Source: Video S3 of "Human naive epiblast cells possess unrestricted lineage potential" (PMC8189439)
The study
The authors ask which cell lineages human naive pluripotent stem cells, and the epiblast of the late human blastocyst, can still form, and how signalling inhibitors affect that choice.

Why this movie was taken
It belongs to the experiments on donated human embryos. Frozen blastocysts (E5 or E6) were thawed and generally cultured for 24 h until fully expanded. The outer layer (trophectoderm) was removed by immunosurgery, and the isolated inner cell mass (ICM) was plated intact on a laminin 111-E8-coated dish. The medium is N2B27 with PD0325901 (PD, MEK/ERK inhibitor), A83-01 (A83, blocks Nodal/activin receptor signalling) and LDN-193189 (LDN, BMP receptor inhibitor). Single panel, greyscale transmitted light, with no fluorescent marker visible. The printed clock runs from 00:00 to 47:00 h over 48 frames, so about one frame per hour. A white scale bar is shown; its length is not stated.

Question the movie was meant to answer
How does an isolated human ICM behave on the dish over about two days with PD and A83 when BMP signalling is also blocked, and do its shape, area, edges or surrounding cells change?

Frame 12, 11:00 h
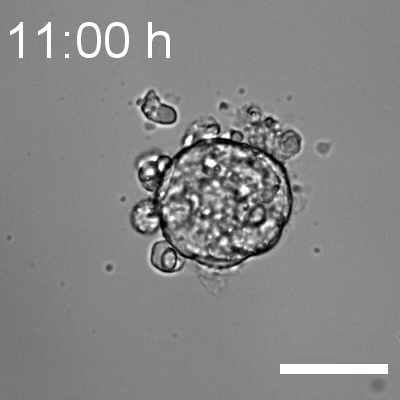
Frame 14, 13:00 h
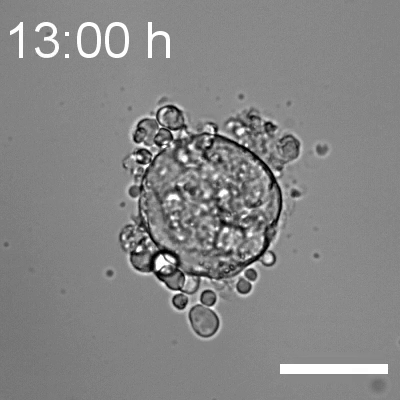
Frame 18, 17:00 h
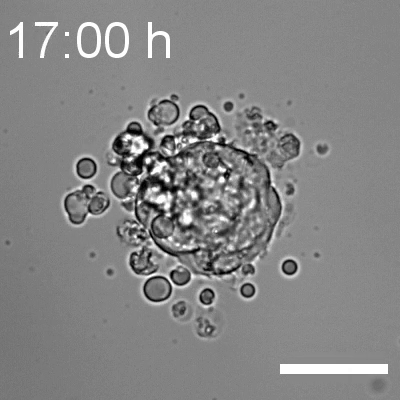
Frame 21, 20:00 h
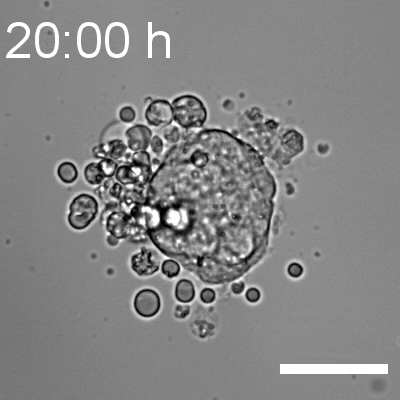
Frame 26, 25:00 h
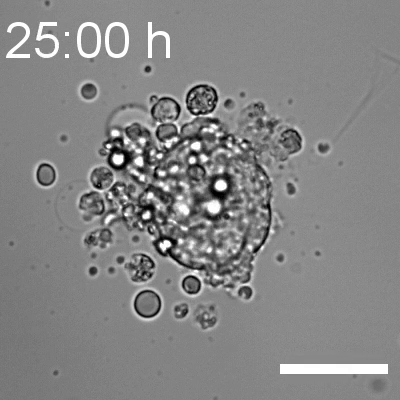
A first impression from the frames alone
The ICM seems to keep one protrusive pole, with cell loss mostly on the opposite side. Seen in frames: thin or pale outgrowths recur at the lower end of the ICM. They are the faint fan at 11:00, the granular cap at 20:00-22:00, the pale lobes at 29:00-30:00, the flat skirt at 36:00-40:00, the pale cap at 42:00-45:00 and the sharp corner at 47:00. Refractile and lysing bodies gather mainly on the upper and debris-facing flanks. The notes treat these as separate episodes. Inference: the ICM may have a lasting functional axis. It could be inherited from the embryo (polar trophectoderm side versus cavity side, or a pre-sorted group of hypoblast or residual trophectoderm cells), or set at plating by which side was damaged. Debris could also simply shield one side from laminin. The pattern is not perfect: a pale layer widened on another flank at 17:00, and fibres appear on several sides by 47:00.

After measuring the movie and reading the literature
Embryo cell clump bulges repeatedly toward one side
One clump of human embryo cells repeatedly put pale outgrowths out of its lower edge, in 19 of 22 scored frames, but cells were lost there too, the outgrowths were of different kinds and it finally spread on all sides, so a lasting built-in axis is not shown.

An inner cell mass, freed of its trophectoderm and placed on laminin with MEK, Nodal and BMP receptors blocked, takes two days to settle and spread. The first reader suggested that it keeps one protrusive pole and loses cells at the other. The tests that this claim most needs cannot be run here: there is one explant, no marker, no known orientation, and the other two movies show flat stem-cell cultures.

The directional half is real as a description of this explant. Scoring rotated and flipped frames, I placed 19 of 22 outgrowths in the bottom quadrant, and 9 of 10 time blocks. That is tighter than if outgrowths could merely be seen only where debris is thin (P 0.0005 to 0.013). My blinding was imperfect, and in the frames the first reader had not named the result weakens to 8 of 11, with P 0.013 to 0.069.

The second half is weaker. Refractile bodies are commoner at left and top (65-88% of debris pixels), but much is old material stuck to the dish. When shedding surged at 12-15 h, the bottom gained most. The granular cap at 20-22 h crumbles at this very pole by 23 h, and the pale lobes at 29-31 h look like blebs or ghosts. Convincing flat skirts come only from about 39 h. So the 'pole' combines spreading with cell loss.

A lasting axis is not shown. The mass shifts and seems to roll before about 12 h. Its texture can be followed over only 13 of 47 frame steps, so outgrowths cannot be tied to the same cells. The favoured direction drifts from about 40 to 115 degrees, and in the last hours the edge advances on every side.

My preferred reading, untested, is ordinary: an early foothold biased later spreading, while dead bodies hindered or hid other flanks. Debris alone explains the earliest and latest outgrowths well enough, since the bottom was then as clean as the right. It fits the middle period poorly, when the right was much cleaner. An inherited pole or leftover polar trophectoderm is possible but unlikely. The authors raise leftover polar trophectoderm themselves, and one of their N2B27 explants is two-sided. Of two sister explants in the same inhibitors, one spread nearly evenly with its debris over the centre.

The paper passages I read describe outgrowth but not its direction. My searches found related immunosurgery studies but no matching report. Filming several washed explants of marked orientation would test it.

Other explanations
1. Debris alone shields or hides the other sides (about 25%). For: left and top are mostly covered; at 8-11 h and after 39 h the bottom is as clean as the right, so the first fan and last caps fit this. Against: in frames 13-39 the right is much cleaner than the bottom, yet outgrowths are mostly at the bottom; the null predicts a mean of 18-28 deg, not 84; 8-67% of angles (median 38%) were cleaner than the chosen one.
2. Unlike events in one explant, grouped by frame choice and eye (about 17%). For: different structures, cap lysis at the pole, imperfect blinding, weaker result in unnamed frames. Against: R=0.94 in the 5 unnamed blocks.
3. Inherited axis, or residual polar trophectoderm or hypoblast at one pole (about 8%). For: the authors say polar trophectoderm may persist after immunosurgery, and 1 of 2 N2B27 explants in Fig. S7B is two-sided. Against: early rolling, no cell link between outgrowths, all-round spreading at the end. The GATA3/SOX2 stains in Fig. S7C are of other explants and cannot decide it.
4. Drift or splice artefact: not supported; background steady.

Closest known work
PMC8189439 (source; keyword passages and figures opened) is nearest. Same: outgrowth of isolated human ICMs, one-sided or patchy trophoblast in N2B27, residual polar trophectoderm raised as a cause. What is left as new: only the timed angle of outgrowths and debris in this one explant.
PMC12621310 (keyword passages opened): ICMs isolated by immunosurgery and filmed 24-48 h; rabbit, blastocyst-like or halo structures; no directional outgrowth in the passages read.
PMC5680175 (keyword passages opened): immunosurgery with MEK/FGF block, ICM remakes trophectoderm; mouse; no debris axis in the passages read.
PMC7816124 (keyword passages opened): immunosurgery, and polar trophectoderm as the implanting side in human; its mouse ICMs hung free and stayed circular.
PMC6310885 (not opened; abstract only): single-cell spreading may be isotropic or anisotropic; a loose analogue.

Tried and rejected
Automatic faint-texture score for thin lamellae: rejected; masked on debris sides and near zero on visible cases (skirt at frame 41, fibres at frame 48). Interior polar correlation: positive control worked, but most frame pairs were at the null level, so it neither proves nor excludes rotation. Radial kymographs: show debris arrival, but the left and top body edge was too confounded for rates. Contours used hand-set prior boxes, so edge and area values are approximate and stray at thin skirts in frames 40-41 and 47-48. Rayleigh p on single frames (2e-8) rejected because frames are not independent. My first-draft statement that the right is always the cleanest side was wrong and is now limited to frames 13-39.

